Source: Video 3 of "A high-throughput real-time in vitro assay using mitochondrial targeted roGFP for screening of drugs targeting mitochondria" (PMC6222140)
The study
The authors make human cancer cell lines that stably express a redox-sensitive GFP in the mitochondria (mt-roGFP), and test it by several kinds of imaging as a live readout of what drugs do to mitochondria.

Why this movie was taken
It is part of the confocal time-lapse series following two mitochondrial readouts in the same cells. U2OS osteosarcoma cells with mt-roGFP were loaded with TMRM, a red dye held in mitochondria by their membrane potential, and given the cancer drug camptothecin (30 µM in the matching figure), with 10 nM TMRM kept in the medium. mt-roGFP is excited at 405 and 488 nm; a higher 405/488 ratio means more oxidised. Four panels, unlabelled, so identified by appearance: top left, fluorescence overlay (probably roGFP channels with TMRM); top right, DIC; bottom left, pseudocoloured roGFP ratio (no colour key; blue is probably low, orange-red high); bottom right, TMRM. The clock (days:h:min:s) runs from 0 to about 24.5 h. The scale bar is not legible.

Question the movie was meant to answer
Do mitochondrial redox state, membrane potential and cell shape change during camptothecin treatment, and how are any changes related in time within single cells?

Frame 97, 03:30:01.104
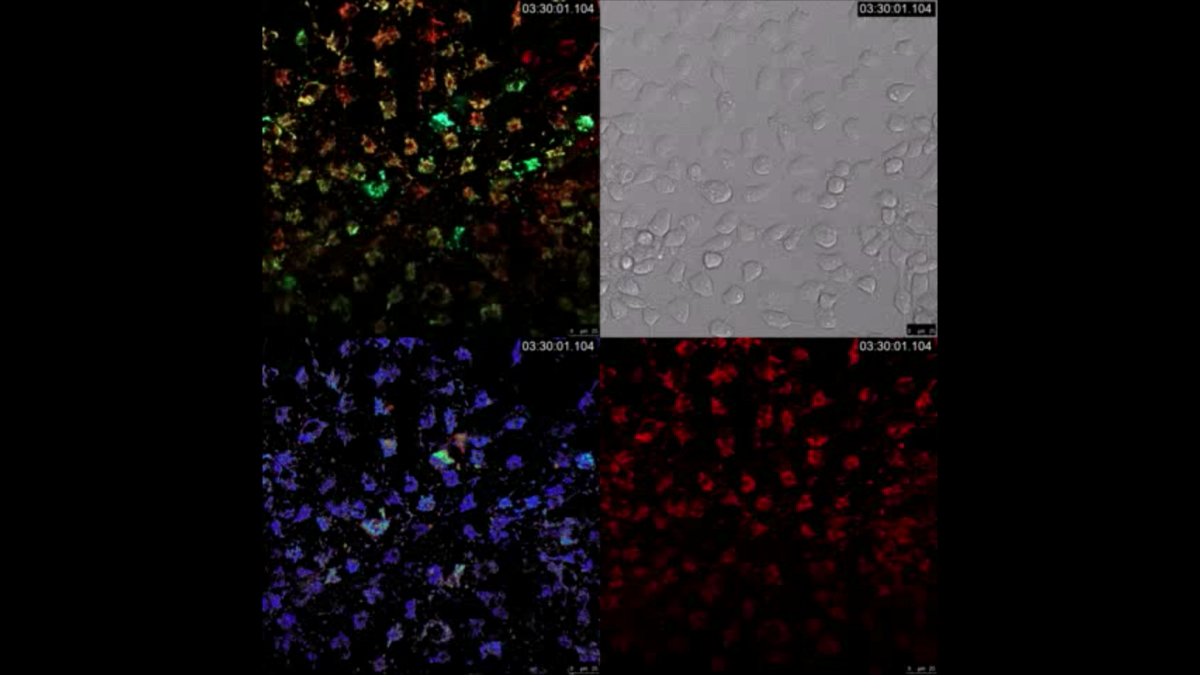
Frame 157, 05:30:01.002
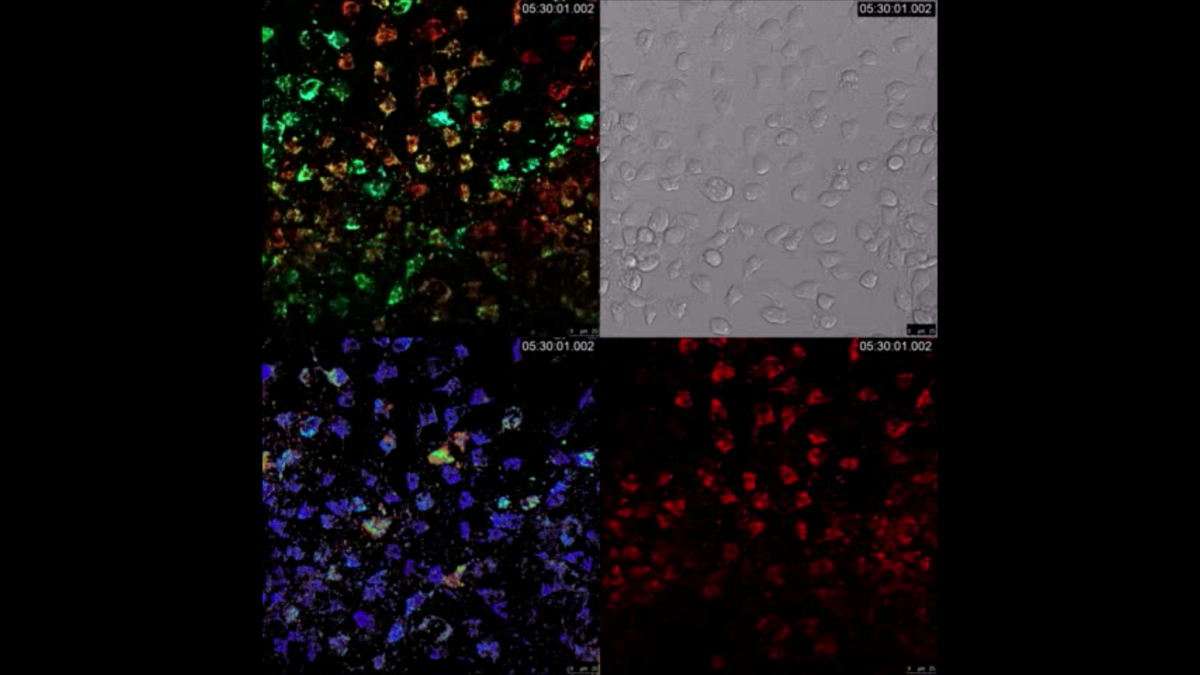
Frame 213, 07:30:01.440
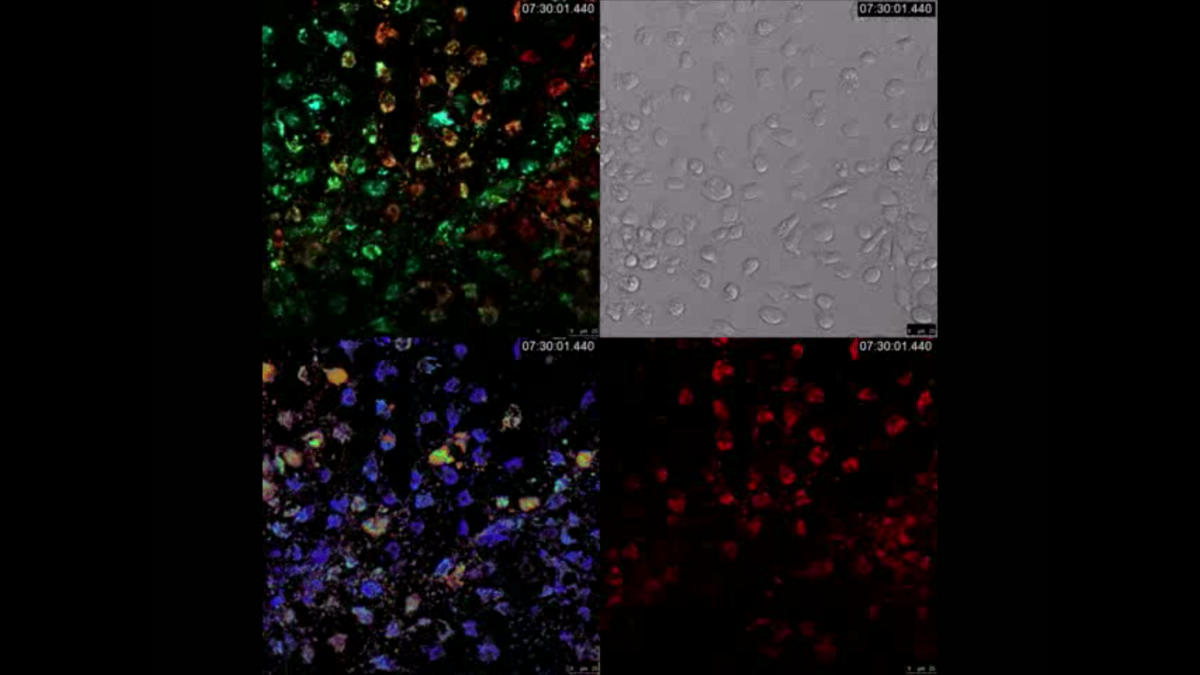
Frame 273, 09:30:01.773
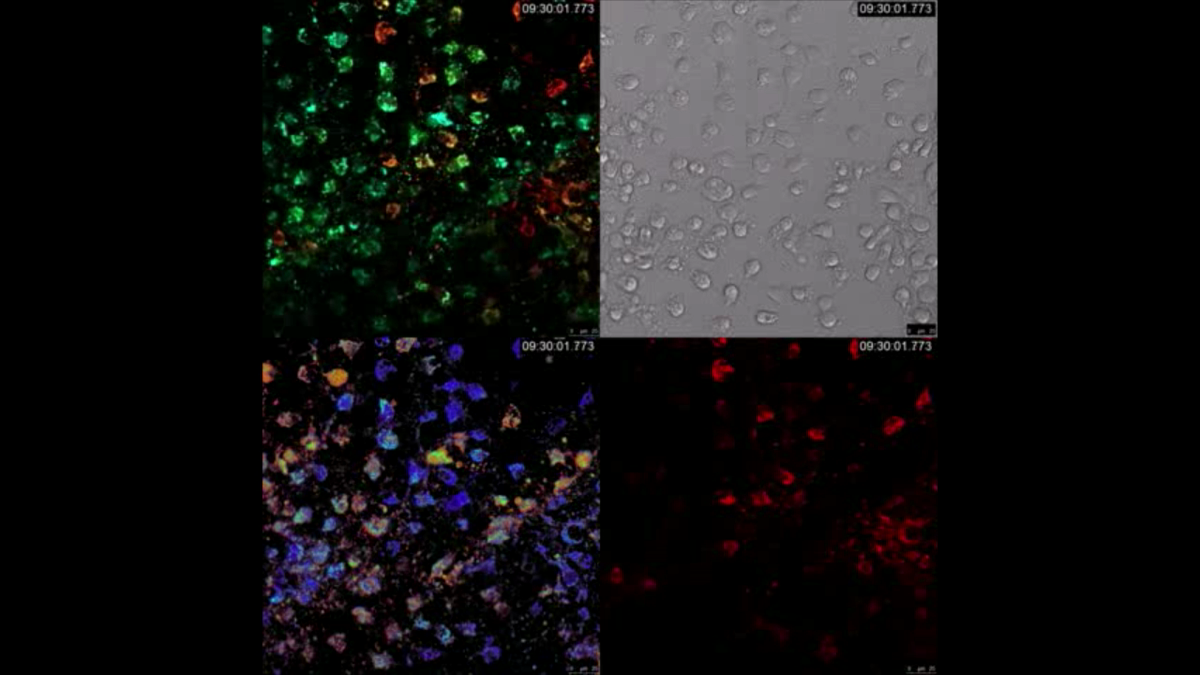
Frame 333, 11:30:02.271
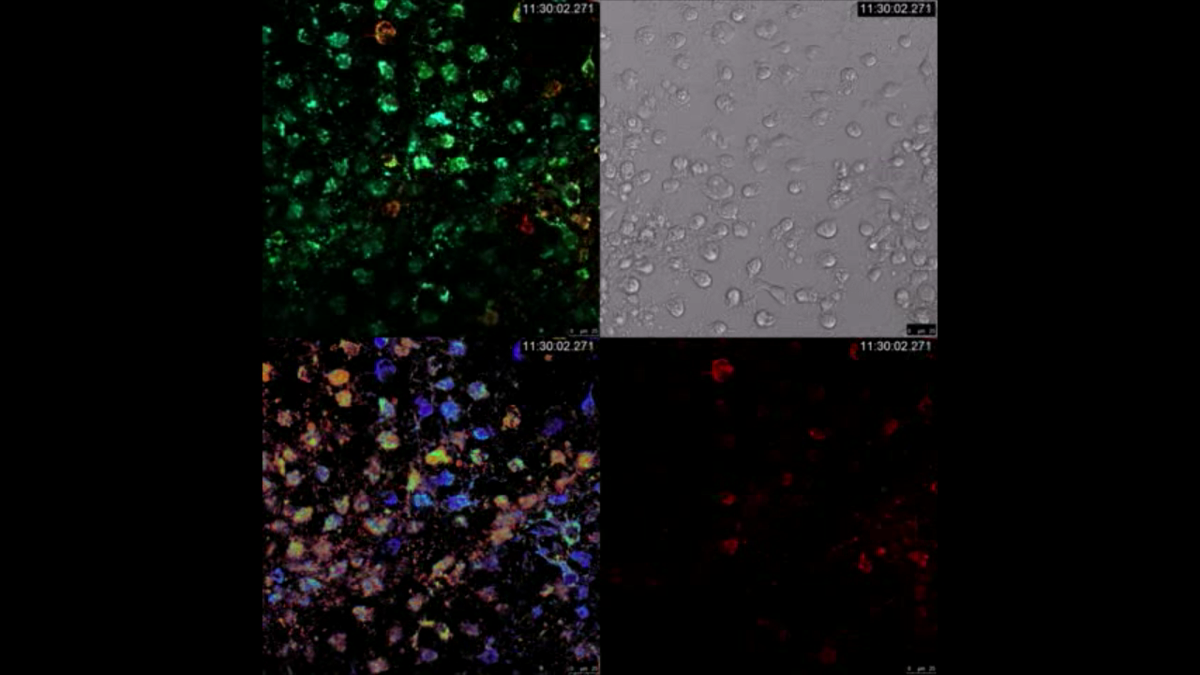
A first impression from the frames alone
Depolarisation is nearly universal by 11.5 h, more complete and earlier than a replication-dependent mechanism readily predicts. Frames: potential fails cell by cell, mainly between about 4.5 and 11.5 h, until about nine in ten tracked cells have lost TMRM. Established: the classical camptothecin lesion becomes lethal when replication meets trapped topoisomerase I, and only part of an asynchronous culture is in S phase at once. High camptothecin also blocks transcription elongation, which can deplete short-lived survival proteins such as MCL-1 without replication. Inference: at the probable 30 µM dose, death may come from transcription block, direct mitochondrial action or imaging/TMRM stress rather than replication damage. No untreated TMRM control is shown.

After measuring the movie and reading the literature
Near-total dye loss contradicts paper's own data
In this one movie labelled camptothecin, 95 of 107 tracked cells lost the dye that reports mitochondrial charge by 11.5 hours, but the paper's own flow cytometry shows most camptothecin-treated cells still holding it after 24 hours, so the movie cannot be used to argue how camptothecin kills.

The central comparison goes against reading this movie as camptothecin's general effect. In the paper's flow cytometry at 24 h, most camptothecin-treated cells remain TMRM-positive with a low ratio, while staurosporine-treated cells are nearly all TMRM-low (Fig 5B, by eye). The movies show the opposite: 99% of 107 tracked cells lose TMRM by 18 h under camptothecin, but only 25% of 114 by 24 h under staurosporine. Fig 1C also shows many spread, unoxidised cells after 24 h at 30 µM, and Fig 2F about 60% high-ratio cells. Fig 2A and 1B, in contrast, do show damaged camptothecin cells, so the paper's own record is mixed.

The observation itself stands for this field. TMRM disappears cell by cell: about 12 of 107 cells by 4.5 h, 50 by 8 h and 95 by 11.5 h, with 84-91% at 11.5 h across cutoffs. Each cell falls over about 1.5 h, while the population takes about 8 h. Survivors keep most of their dye, so bleaching is not the main cause. Limits are real: survivors are a selected group, dye loading was still settling at the start, overlay brightness changed in the first 3 h, and cells already dark by 2.5 h were not counted.

What cannot be told is why. Cells round within 1-4 h, before most TMRM loss, whereas cells in the short camptothecin movie mmc5 remain spread at 2 h. Two explanations fit: extra stress in this well or set-up, or exchanged labels between videos 3 and 4. The second is only an inference; Fig 4 repeats the video labels, flow cytometry may lose dead cells, and its dose is not given in the caption. Raw metadata would settle it.

The first reader's argument, that near-universal loss speaks against replication damage, therefore lacks a secure premise. Replication-independent killing by micromolar camptothecin is already known: 25 µM kills quiescent fibroblasts in a transcription-dependent way (PMC4756817), and 20 µM depresses large anti-apoptotic genes (PMC3806802). But transcription block, MCL-1 loss and direct mitochondrial action were not measured here, nor was S phase. The reader's concern about stress and the missing live vehicle control was well placed.

The loss is in the source paper (Fig 4C). What remains is a counted time course and an inconsistency worth asking the authors about. Tests needed, none runnable here: file metadata, a replicate, vehicle plus TMRM under the same light, and a cell-cycle reporter.

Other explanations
1. Genuine camptothecin effect via transcription-blocking topoisomerase I lesions (0.25). For: 25 µM kills about 70% of quiescent fibroblasts by 24 h, blocked by flavopiridol (PMC4756817); 20 µM depresses large anti-apoptotic genes (PMC3806802). Against: if the dose alone sufficed, Figs 1C, 2F and 5 should also be near-universal; they are not.
2. Replication-dependent lesion only (0.07). For: the partial killing in Figs 1C, 2F and 5 is what this predicts. Against: 95 of 107 by 11.5 h here. S phase not measured.
3. Direct mitochondrial action, including TOP1MT (0.05). No test here; staggered loss with near-full TMRM in survivors speaks mildly against it.
4. Pure bleaching, focus or display artefact (0.03). Against: abrupt staggered falls, survivors, staurosporine series. Slow fade of about 20% and early focus or shape change do exist.
5. MCL-1 depletion: a sub-case of 1, untested.

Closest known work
Nearest on the observation: PMC6222140 (source, opened), the same movie and Fig 4C. Left as new: only the counted time course and the disagreement between video 3/4 and Fig 5.
Nearest on mechanism: PMC4756817 (opened at passages): 25 µM camptothecin kills quiescent WI38 hTERT cells, transcription-dependent; fibroblasts, endpoint, no TMRM.
PMC3806802 (opened at passages): 20 µM camptothecin and elongation of large genes; no death kinetics.
PMC6135836 (opened): U2OS, 25 µM, 24 h, sub-G1 and caspase cleavage; bulk endpoints.
Not opened, search result only: PMC9481636 (replication-linked camptothecin death), PMC2781802, PMC9669385.

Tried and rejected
- My first version credited a camptothecin dose effect at 0.85 and a transcription component at 0.55. Opening Fig 5 and Fig 1 went against it and both were lowered.
- Staurosporine movie as proof that the drug, not the conditions, causes the loss: withdrawn. It is another field and drug, and its low death contradicts Fig 5. It still argues against simple bleaching.
- Bleaching, focus, saturation: rejected as the main cause, with the limits listed.
- Held frames: one sample per acquisition.
- Coarser staurosporine measure gave 11% lost at 12 h; same-tracker value is 4%.
- Resveratrol and EGCG movies as dye controls: TMRM panels black. CCCP as positive control: layout mismatch, not used.
- Mechanism from completeness: rejected, no cell-cycle marker.

